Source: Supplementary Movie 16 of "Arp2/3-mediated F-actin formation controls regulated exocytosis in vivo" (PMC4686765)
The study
The authors image salivary glands dissected from third-instar Drosophila larvae and kept alive in culture. The secretory cells hold large granules (3-8 µm across) of mucin cargo that fuse with the apical membrane, which faces the gland lumen. The authors test what actin and its regulators do in this process.

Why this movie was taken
It is part of the drug experiments on actin. A secreting gland was treated with 10 µM cytochalasin D, a drug used to block actin polymerization, added to the medium immediately before imaging. This is the full imaging frame; Supplementary Movie 15 is a closer view of the same recording. Left panel, red: Lifeact-Ruby, reporting F-actin. Right panel, green: Zip-GFP, reporting non-muscle myosin II. The panels appear to show the same field. No structures are labelled. The printed clock runs from 00:00:00 to 01:27:20, read as hours:minutes:seconds; about 394 distinct frames implies roughly 13 s per frame. Confocal; scale bar 5 µm.

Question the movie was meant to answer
During cytochalasin D treatment, what happens over time to the F-actin and myosin signals, at the secretory granules and elsewhere in the gland cells?

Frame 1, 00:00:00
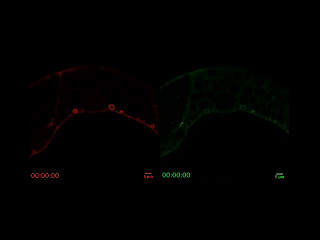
These larval salivary gland cells are caught in the act of secretion, with actomyosin coats on a few granules at the apical membrane, which lines the dark lumen enclosed by the curve of the epithelium. The cytoplasm is packed with mucin granules, which appear as round voids in the diffuse Zip-GFP; the largest void is probably the nucleus. Lifeact marks F-actin along the apical cortex, more weakly at the basal surface, and along a lateral boundary between neighbouring cells. It also forms bright rings, roughly 4-5 µm across, on granules touching the apical membrane, while the stored granules deeper in the cell carry none. Fainter myosin II rings match several of these coats.

Other work on this gland shows that a granule acquires actin only after fusing, then recruits myosin II, and that the contracting coat squeezes the viscous glue into the lumen within a few minutes. The coated granules here are therefore probably already fused, and the smaller, filled-looking ones may be partly emptied. Cytochalasin D caps filament barbed ends and so blocks growth. Having only just been added, it has probably had little effect yet; the test is whether coats still form, recruit myosin and contract, and whether the cortex survives.

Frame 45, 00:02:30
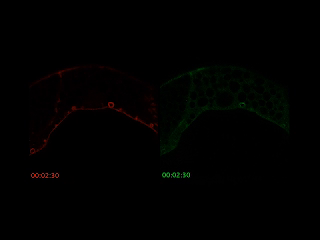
The actomyosin machinery is still working in these first minutes: one fused granule gains myosin while another coat dwindles. The largest coated granule keeps a continuous F-actin ring, which becomes rounder and thicker, and by about two minutes its Zip-GFP ring stands out more clearly from the cytoplasm. That suggests myosin II is still loading onto actin already in place, yet the granule has hardly shrunk, so recruitment has not produced obvious squeezing. The coated granule nearer the lateral boundary shrinks and dims to a small remnant, probably finishing its emptying and disassembling its coat. At the far end of the apical membrane, a compact actin patch gives way to an open ring, either a newly coated granule or one moving into focus.

The apical cortex stays continuous but straightens into angular segments, while its myosin and the bright myosin patch near the lateral boundary fade. An early drug effect is possible, but the stored granules' outlines also change, so focal drift may contribute.

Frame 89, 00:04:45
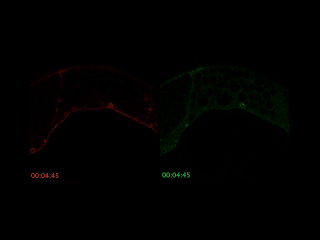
The largest fused granule now closes down, so its actomyosin coat is probably contracting despite the drug. Over about two minutes its F-actin ring narrows gradually and its central space fills in, leaving a compact mound on the apical membrane. Myosin II stays with it, going from a thin ring to an uneven patch, as expected if preassembled filaments are being pulled together and the glue squeezed out. This revises the earlier impression of recruitment without squeezing: contraction seems to have lagged behind myosin loading. Coat collapse without full emptying, or the granule slipping out of focus, remains possible, since no cargo is visible in the lumen.

Smaller coats along the apical membrane flatten into the cortex, while the ring at the far end persists almost unchanged. No clear new coat forms here, which could be an early sign of blocked actin assembly, but the interval is short. The apical cortex stays continuous, and a small myosin focus appears on it near the lateral boundary and persists.

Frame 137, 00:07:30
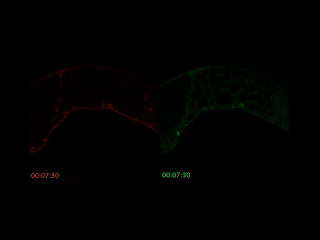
Myosin II is now gathering into discrete clusters on the apical cortex instead of building new granule coats. From about six minutes, a Zip-GFP focus appears where the apical membrane bends, between the lateral boundary and the persistent ring, and brightens over the next minute or so. Lifeact shows no matching ring or clear gain there, so myosin is probably condensing on existing cortical actin. Cytochalasin can break actin networks into contractile foci in other cells, making this a plausible early drug effect; a small granule coat out of plane could look similar. Fainter myosin foci also appear along the apical membrane near small actin bumps, while the earlier focus dims.

The collapsed granule shrinks further to a low actin remnant that keeps some myosin. By contrast, the ring at the far end barely changes diameter while its faint myosin ring fades, so this coat appears stalled rather than contracting. The apical F-actin line remains continuous, and again no clear new coat forms.

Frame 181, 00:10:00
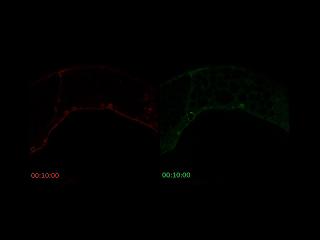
A granule beside the apical membrane now gathers myosin II without a detectable F-actin coat, so new coat building continues in an altered form. At the start of the interval it is a bare void in the cytoplasmic Zip-GFP, near the lateral boundary. Myosin puncta appear on its rim within about a minute and brighten into a broken ring over the next minute, while Lifeact shows no matching ring. This departs from the actin-then-myosin order and suggests that cytochalasin uncouples myosin recruitment from bulk actin assembly. Membrane-linked Rho signalling could do this, though filaments too short or sparse for Lifeact to reveal remain possible. The granule has probably fused, yet it barely changes size, as expected if myosin lacks a continuous actin network to pull on.

The myosin focus at the apical bend becomes compact and then dims, suggesting transient clustering. The far-end actin ring persists but weakens, and the apical F-actin line stays continuous, so older actin structures outlast the apparent block on new coat assembly.

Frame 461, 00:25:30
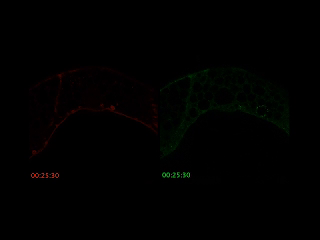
Myosin II now cycles on and off granule membranes without producing obvious emptying. The earlier myosin ring near the lateral boundary has gone by about 11 minutes. At 23 minutes a dotted Zip-GFP ring decorates a larger granule there, then fades over about the next two minutes, leaving the granule about the same size. Another large granule, beyond the apical bend, gains its first myosin dots on the side facing the lumen at about 24:40 and a dotted ring around its whole rim within a minute. Lifeact shows no matching coat on either, which strengthens the case that myosin is recruited by a membrane signal but finds too little continuous actin to contract. The signal may then switch off, or unanchored myosin may detach.

The far-end granule contrasts with these: its older F-actin ring becomes compact at about 21 to 22 minutes as myosin briefly joins it, so pre-existing actin can probably still support contraction. A rounded actin remnant persists at the bend, and the apical F-actin line remains continuous, suggesting that these structures turn over slowly or resist the drug.

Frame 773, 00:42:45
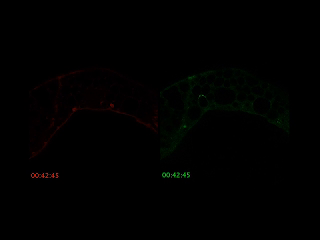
Granules that recruit myosin II without a clear F-actin coat scarcely contract and then fuse with one another. On the large granule beyond the apical bend the dotted ring keeps gaining myosin until about 28 minutes, yet its diameter falls only from about 8.6 to 8 µm. At about 29 minutes the ring parts into foci on either side of a neck, which opens into the granule on its basal side and leaves one elongated void. Myosin caps the side away from the lumen from about 31 to 34 minutes, nearly vanishes as a neighbour joins at about 34 to 35, then returns as a brighter arc by 37 to 38 and disperses. The granule ends about twice as wide. Merging explains this growth, though back-flow from the lumen could add to it. Loading after each merger suggests that new membrane triggers a recruiting signal, perhaps Rho.

A granule between the sharp apical bend and the nucleus carries a full myosin ring at 29 to 31 minutes and another at 34 to 36. Each time it narrows by roughly a tenth and springs back, so myosin may pull briefly but cannot hold tension. Another cap forms on a granule there by 42 minutes. From about 38 to 40 minutes a faint Lifeact outline surrounds the large granule, far dimmer than the apical line, so sparse filaments may be present. The apical F-actin line persists, with a brighter knot at its sharp bend, while lateral actin looks weaker and clumpier, and a myosin focus appears near its apical end.

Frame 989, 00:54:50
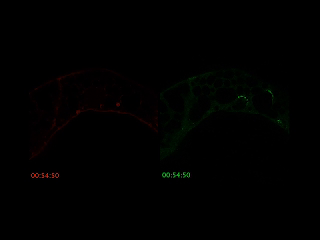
The secretory granules are swelling and merging instead of emptying, while myosin II keeps returning to their membranes. At about 46 to 47 minutes the large granule beyond the apical bend opens into neighbours on its basal side: the walls between them disappear and a wider, angular void remains. Myosin reaches this enlarged granule three to four minutes later, as a broken ring at 50 to 51 minutes that resolves into a bright arc on its far side. By about 52 minutes a second arc caps an enlarged granule beside the nucleus. Neither closes down.

Near the lateral boundary, the capped granule loses its myosin by about 45 minutes and then widens. It and its apical neighbour remain separate until about 53 minutes, when the wall between them is lost and one elongated void replaces both. This favours granule-granule merging, though focal drift could contribute.

A faint Lifeact streak lies along the large granule's far side from about 46 minutes, before the myosin arc arrives there. Sparse filaments may help anchor myosin without forming a coat strong enough to squeeze, though the streak could belong to neighbouring structures.

The older compact actin ring near the apical membrane and a neighbouring crescent persist but move apart, probably pushed by the granule expanding between them. The apical F-actin line remains continuous, but it thins where the large granule presses toward the lumen.

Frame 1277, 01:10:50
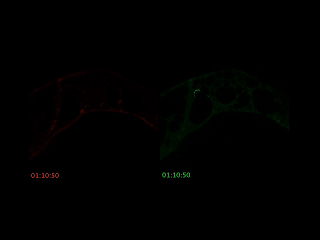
Granules are fusing with granules, and myosin II then loads where membrane was added. Near the lateral boundary, the elongated granule formed by the last merger gains a myosin cap at its basal end at about 57 minutes. Its neck to the small granules on its basal side is then lost at about 66 to 68 minutes, leaving one void with a bulge. Myosin appears on that bulge by about 69:30 and brightens into a cap a minute later, with a fainter arc further along the rim. Incoming membrane probably carries or acquires a local recruiting signal, so many of the pulses may mark fusion events. The granule beside the nucleus loses its earlier arc by about 63 minutes, gains a brief cap at 67, and stays large.

Lifeact shows no strong coat under the new caps, and neither granule empties. Instead, the large granule beyond the apical bend appears to open toward the lumen. The apical F-actin line beneath it thins, breaks from about 62 minutes and shows a gap of about 4 µm by 70:30; the cytoplasmic Zip-GFP strip is missing there too. A widened fusion pore would explain both losses better than actin loss alone, although membrane tilt could mimic it. In untreated glands such pores reach about 1.6 µm and then constrict, which needs myosin II activity (PMC10501449). Elsewhere the apical F-actin persists, while the old compact ring, now between expanded granules, dims and loses its clear ring shape.

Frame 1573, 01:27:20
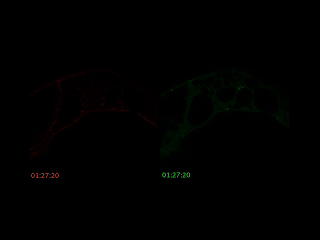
Granules still merge and recruit myosin II, but after nearly 90 minutes in cytochalasin D they cannot squeeze themselves empty. A small granule on the basal side of the one beside the nucleus disappears by about 76 minutes, leaving a larger, rounder void. Zip-GFP caps that side at about 78 minutes and peaks near 80, supporting loading where membrane was added. The cap lingers to the end with no strong Lifeact coat or lasting shrinkage. The large granule beyond the apical bend gains myosin arcs at its apical corner at about 73 to 75 minutes and again at 79 to 81, then loses them, and it stays wide.

The gap in apical F-actin beneath that granule keeps widening, from about 4 to 6 µm, and no cytoplasmic Zip-GFP strip separates granule from lumen there. The myosin gathered nearby does not narrow it, as would be expected if pore constriction also needs an actin network to pull on. This probably marks an over-wide fusion pore, though local loss of membrane-associated actin or membrane tilt remains possible. Elsewhere the apical F-actin persists, while the bend knot and old compact actin remnants fade. Myosin recruitment thus outlasts robust coat assembly, and force transmission is probably what fails.

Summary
Larval salivary gland cells secrete mucin by fusing granules with the apical membrane. In other work, a fused granule acquires actin, then myosin II, and the contracting coat squeezes the viscous cargo out. Here this machinery initially works: coats that formed before or just as cytochalasin D was added hold F-actin and myosin, and the largest closes between about 3 and 5 minutes. New coats then become abnormal. From about 8 to 10 minutes, Zip-GFP appears as spots, broken rings and arcs on granules with little or no matching Lifeact. These pulses recur to the end. Ringed granules narrow by only about a tenth, and some visibly spring back. From about 29 minutes granules merge with one another, and myosin usually returns two to four minutes after a merger, until a few very large granules dominate the section. Apical and lateral F-actin survive, but from about 62 minutes the apical line opens beneath the largest granule, reaching about 6 µm by the end. Myosin recruitment is thus more drug-resistant than coat assembly, and without a continuous actin network its force probably cannot close the granule.

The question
Largely answered at the granules. Robust Lifeact rings (00:00:00) are not clearly replaced after the first minutes, whereas Zip-GFP keeps arriving transiently (00:25:30, 00:54:50, 01:27:20). At most a faint Lifeact outline follows, roughly a tenth as bright as the apical line; in the paper's untreated recording a coat matches or exceeds that line within about a minute and shrinks. Elsewhere, F-actin persists at the apical, lateral and basal cortex but dims steadily, partly perhaps from bleaching, while cortical myosin forms short-lived foci. This movie has no cargo or membrane marker and only one focal plane, so emptying and complete absence of actin cannot be confirmed here. The paper's separate cytochalasin recording of Sgs3-GFP cargo does show merged granules that stay filled, some opening broadly into the lumen.

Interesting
First, myosin repeatedly follows a merger, often on the side where a granule has just joined (about 29 then 31, 46 then 50, 67 then 69:30, and 76 then 78 minutes). Added membrane may carry or trigger a recruiting signal. In untreated glands, active Rho1 on the fused granule drives actin assembly and myosin activation in parallel (PMC10501449), so blocking actin could leave the myosin branch running. Confidence is moderate; image a Rho sensor with a membrane marker in 3D, then inhibit Rho kinase.

Second, the largest coat collapses early, but its compact remnant lasts until at least about 80 minutes, leaving the apical line from roughly 40 as neighbouring granules expand. Cytochalasin may leave stable, slowly disassembling filaments. Confidence is moderate for persistence, low for mechanism; photobleach the remnants and compare washout.

Third, the gap beneath the swollen granule is missing both apical F-actin and cytoplasm, and widens for 25 minutes. It is probably a fusion pore several times wider than the 1.6 µm reached in untreated glands (PMC10501449), implying that the actomyosin coat also limits the pore. Confidence is moderate, as cortical loss or tilt could look similar; add luminal dextran and label membrane and glue protein.

